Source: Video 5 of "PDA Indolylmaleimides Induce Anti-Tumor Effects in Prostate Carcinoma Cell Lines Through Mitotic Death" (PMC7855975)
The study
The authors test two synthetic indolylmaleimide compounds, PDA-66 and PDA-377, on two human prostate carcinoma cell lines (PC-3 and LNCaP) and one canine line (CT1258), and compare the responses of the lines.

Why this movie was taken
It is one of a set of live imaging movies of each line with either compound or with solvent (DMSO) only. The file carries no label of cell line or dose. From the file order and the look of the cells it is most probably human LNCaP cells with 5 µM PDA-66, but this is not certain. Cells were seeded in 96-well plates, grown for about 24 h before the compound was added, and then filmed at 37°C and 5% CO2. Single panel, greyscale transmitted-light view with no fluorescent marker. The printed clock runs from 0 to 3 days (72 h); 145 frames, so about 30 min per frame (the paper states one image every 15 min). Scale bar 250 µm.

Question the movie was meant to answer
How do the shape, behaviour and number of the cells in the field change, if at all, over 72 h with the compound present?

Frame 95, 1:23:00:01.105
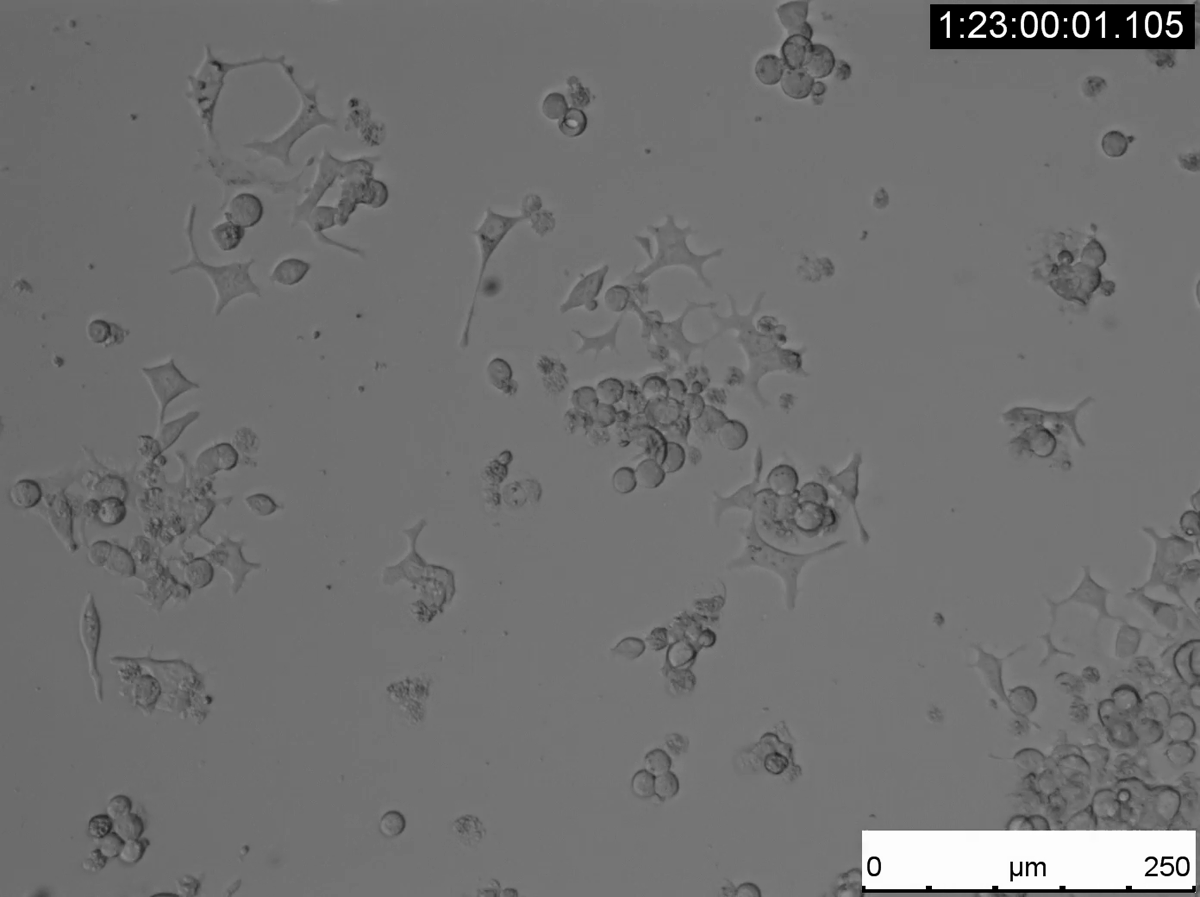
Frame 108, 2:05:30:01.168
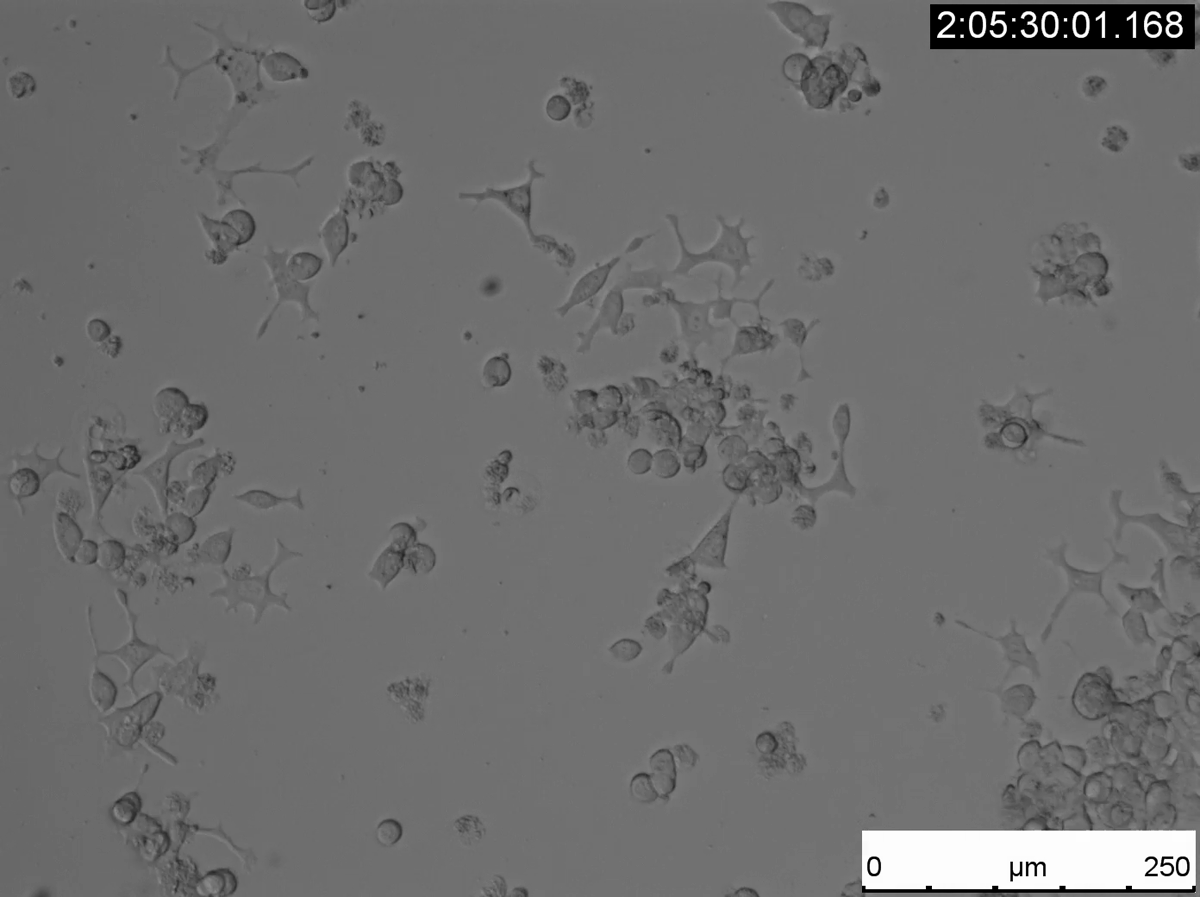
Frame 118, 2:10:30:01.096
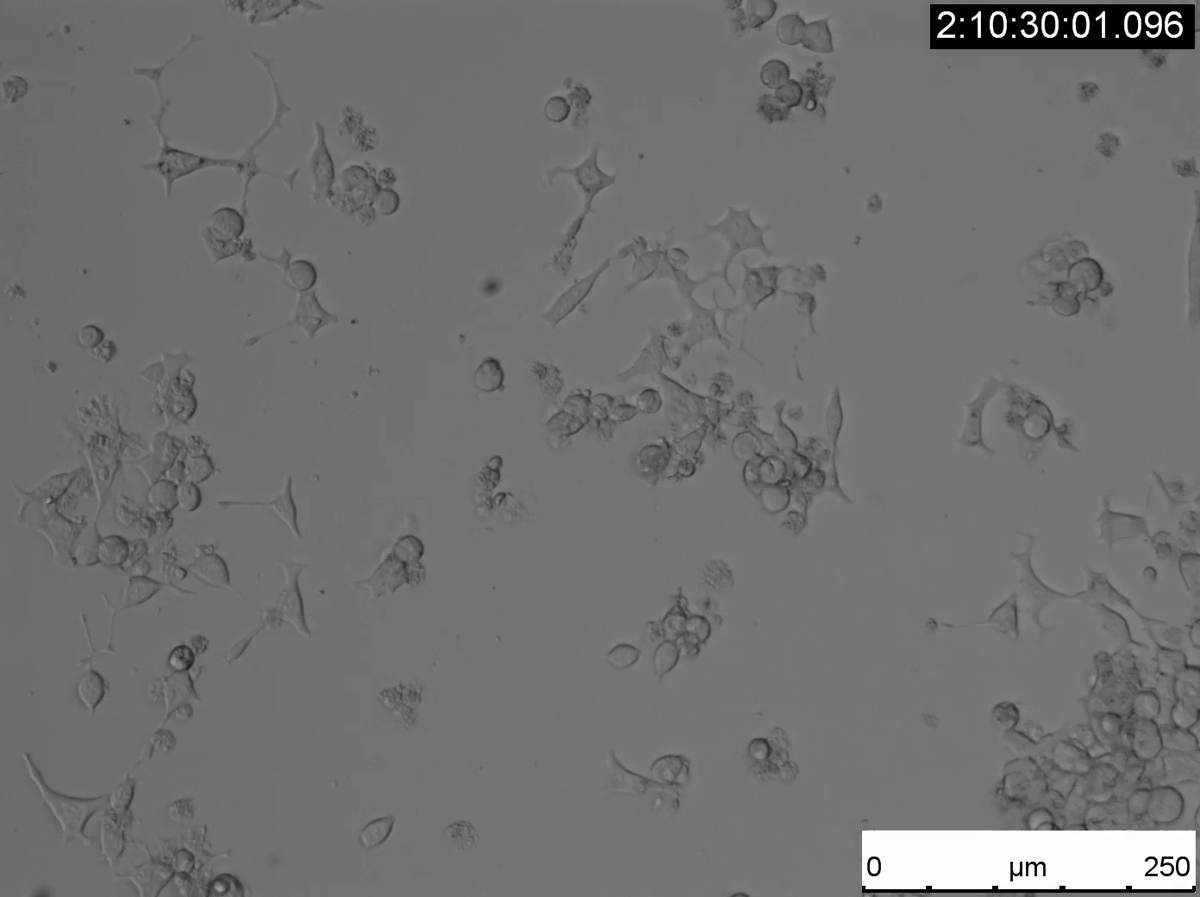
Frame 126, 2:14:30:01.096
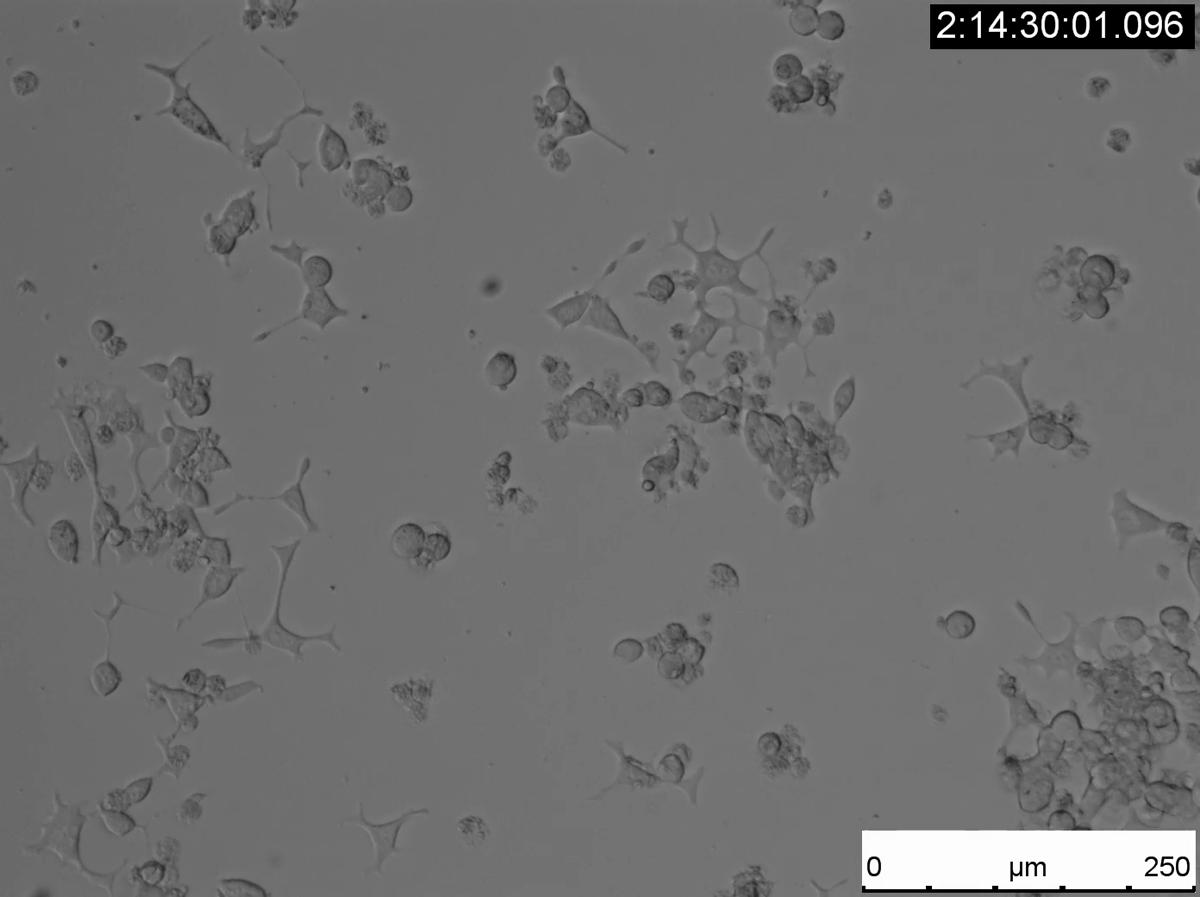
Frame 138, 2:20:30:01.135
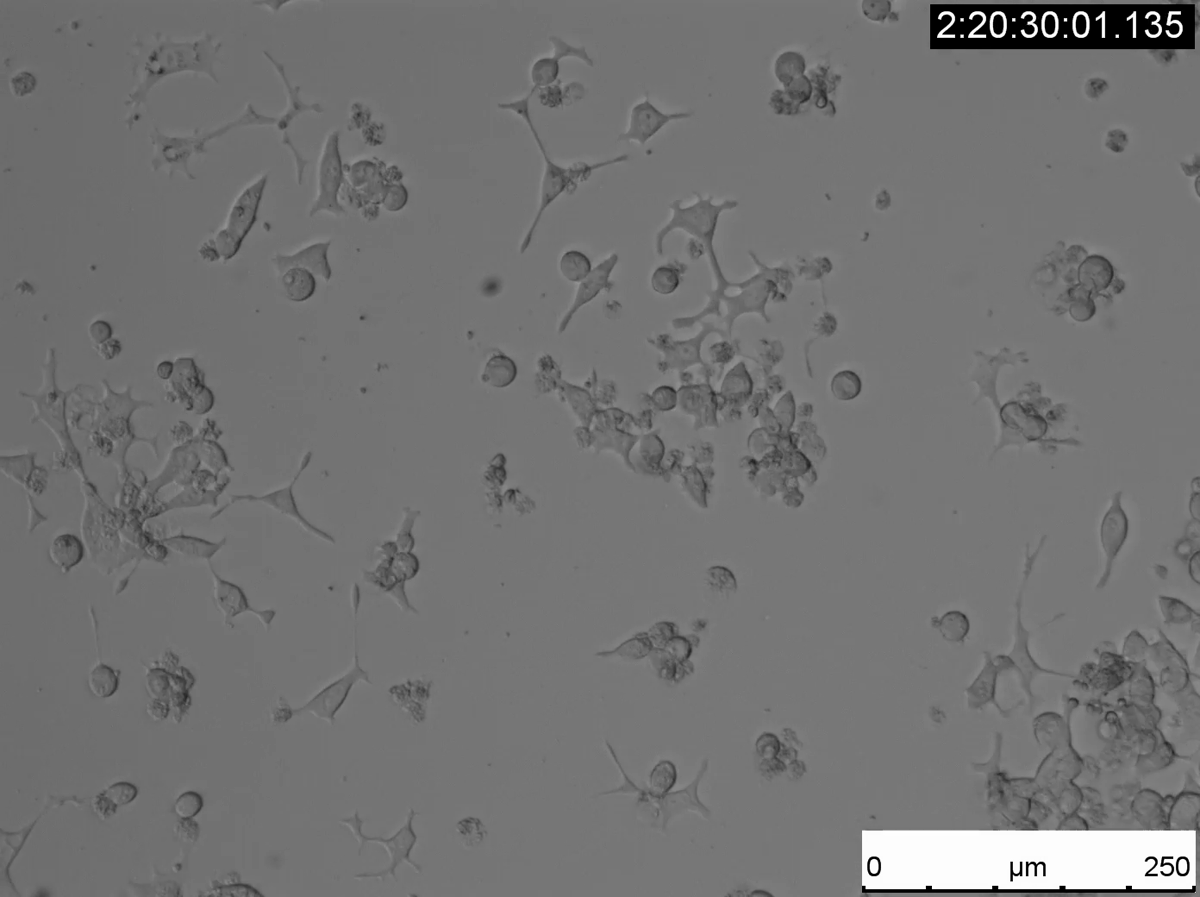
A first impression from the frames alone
A cell points a process at a long-immobile debris particle, shortens onto it and stays rounded there. Seen: a small particle sits at essentially one spot from frame 1. From about frames 95-99 a star-shaped edge cell has a thin arm directed at it. By frames 112-116 the arm is a straight strand ending at or just short of the particle. The body then moves along this line (triangular at 118, oval on a short tether at 120). From about 121-124 to the end it is a sphere with the particle as a bump on its side, about 11-12 h without daughters. The notes recorded the rounding but not the particle. Established: cells under actomyosin tension move toward the adhesion that holds when the others let go. Inference: the particle is a local adhesion island or marks an old footprint, or the cell is contacting it to engulf it. Chance alignment is possible. If particles act as anchors, the final positions of rounded cells would partly reflect debris.

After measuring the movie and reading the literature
Cell rounds up beside debris, near its foot
In one drug-exposed cancer cell, the body shortened along a long thin arm and stayed round about where the arm's foot had been; a speck of debris beside it was probably not the anchor, because the arm stopped visibly short of it for seven hours and the speck shifted when the cell touched it.

What could not be tested comes first. The movie has no label for DNA, adhesion or engulfment, and I made no census of rounding in drug and control movies. The account below concerns one cell.

The first reader saw a cell send a thin arm toward a speck of debris, shorten along it and stay round beside it, and proposed that the speck was an adhesion island or prey. The sequence is real; the key contact is not as described.

The stage jumps by about 10 px, so I measured against a mark on the substrate beside the cell. The speck holds its place from frame 1 to 120 to within about 0.7 px SD, with perhaps 1 µm of slow creep. The arm grows toward it in frames 99-102 and stops. In 15 of 15 frames from 102 to 116, about seven hours, a clear gap of 5-8 µm separates the visible tip from the speck. As the body contracts in 117-120 the tip slides forward and the gap closes. At 121 the speck shifts about 5 µm and then swings around the cell's surface. A firm anchor should not do this. The sphere's centre ends where the foot had been. This separates foot from speck only weakly, because the sphere also reaches the speck's old site.

One cell in Video 4, which looks like untreated LNCaP, passes through the same stages with no particle and divides within about 75 minutes. It was chosen by eye, so it shows that no particle is needed, not how common this is. In the main movie, cells come near 11 of 22 isolated specks against 11.8 expected by chance. Thin tips do so for 11 against 9.05 (P=0.25), and linger for 6 against 3.24 (P=0.09). The tip counts lean toward a preference without being significant.

The treated cell does not divide in about 12 hours. The paper reports microtubule depolymerisation and mitotic arrest under PDA-66, with rounding shown for PC-3 in Figure 2. Arrest is therefore plausible but untested; non-mitotic rounding remains open.

A second speck, still until a process reached it near frame 131, lay over or in the cell body by 137-145. Cells here can carry debris once they touch it; whether they engulf or seek it is unknown.

Rounding with distal tips held is known in HeLa cells (PMC10165398), and uptake of dead cells by non-phagocytes is known (PMC6695441). What is left is one unusual alignment. The proposal that debris anchors cells or sets their final positions is not supported by this case.

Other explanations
1. Particle is the mechanical anchor: about 5%. For: long immobile, arm aimed at it, cell ends beside it. Against: gap in 15 of 15 frames; it shifted at contact. A loosely tethered anchor is not excluded.
2. Active seeking or capture of debris: about 12%. For: particle shifts partly toward the cell and sticks; a second particle near (58,361), still until about frame 129, is touched at 131 and lies over or in the cell body by 137-145, so 2 particles moved on contact (not a census); tip counts above expectation. Against: target is still an external bump after about 12 h; no significant enrichment. Engulfed versus carried on top cannot be told.
3. Non-mitotic rounding (detachment, early death): about 25%. For: no division in about 12 h, a toxic compound. Against: smooth sphere, no fragmentation to the end. This would leave the particle conclusion unchanged and so overlaps with it.
4. Invisible filopodia or skirt bridging the gap: about 10%. For: arm aim, early 1 µm creep, smooth closing. Transmitted light cannot exclude it.
5. Imaging artefact: rejected; streak and second debris patch stay put while the target particle moves.
Shares overlap and do not sum to one.

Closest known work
Nearest opened: PMC10165398 (keyword passages). HeLa cells entering mitosis round up with retraction-fibre tips staying in place. Same: rounding while distal tips hold. Differs: other line, many fibres rather than one long arm, no debris, no drug. Here the tip slid somewhat before contact.
PMC6695441 (keyword passages): normal tissue cell lines engulf dead cells; cancer-cell engulfment cited as earlier work. Same: non-phagocytes take up dead material. Differs: endpoint fluorescence of whole cells; engulfment not shown here.
PMC9106588 (search opening only): adhesion disassembly at mitotic entry. PMC6689027 (search opening only): filopodia adhere to and are pulled by trapped coated beads.
PMC7855975 (source, opened).
Left as new: only the single geometry of an arm stopping short of settled debris; no new principle.

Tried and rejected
Whole-field drift by phase correlation: script failed on an argument; replaced by a local streak. Distant spot as fiducial: fixed in the optics. Template tracking after frame 121: correlation falls to about 0.6-0.9, so bump positions of a check and the stabilised pictures were used. Automatic gap in frames 97-98 (no tip in band) and 121-122 (contact), bumps on the right of the sphere (edge halo) and the frame 145 fit: not used. Videos 2, 8, 11: flat, non-LNCaP-like cells, not used as controls. Video 6: a rounded remnant with a tether is carried by a star-shaped cell, and another cell rounds with small specks on its edge; similar debris handling, not counted as a repeat.

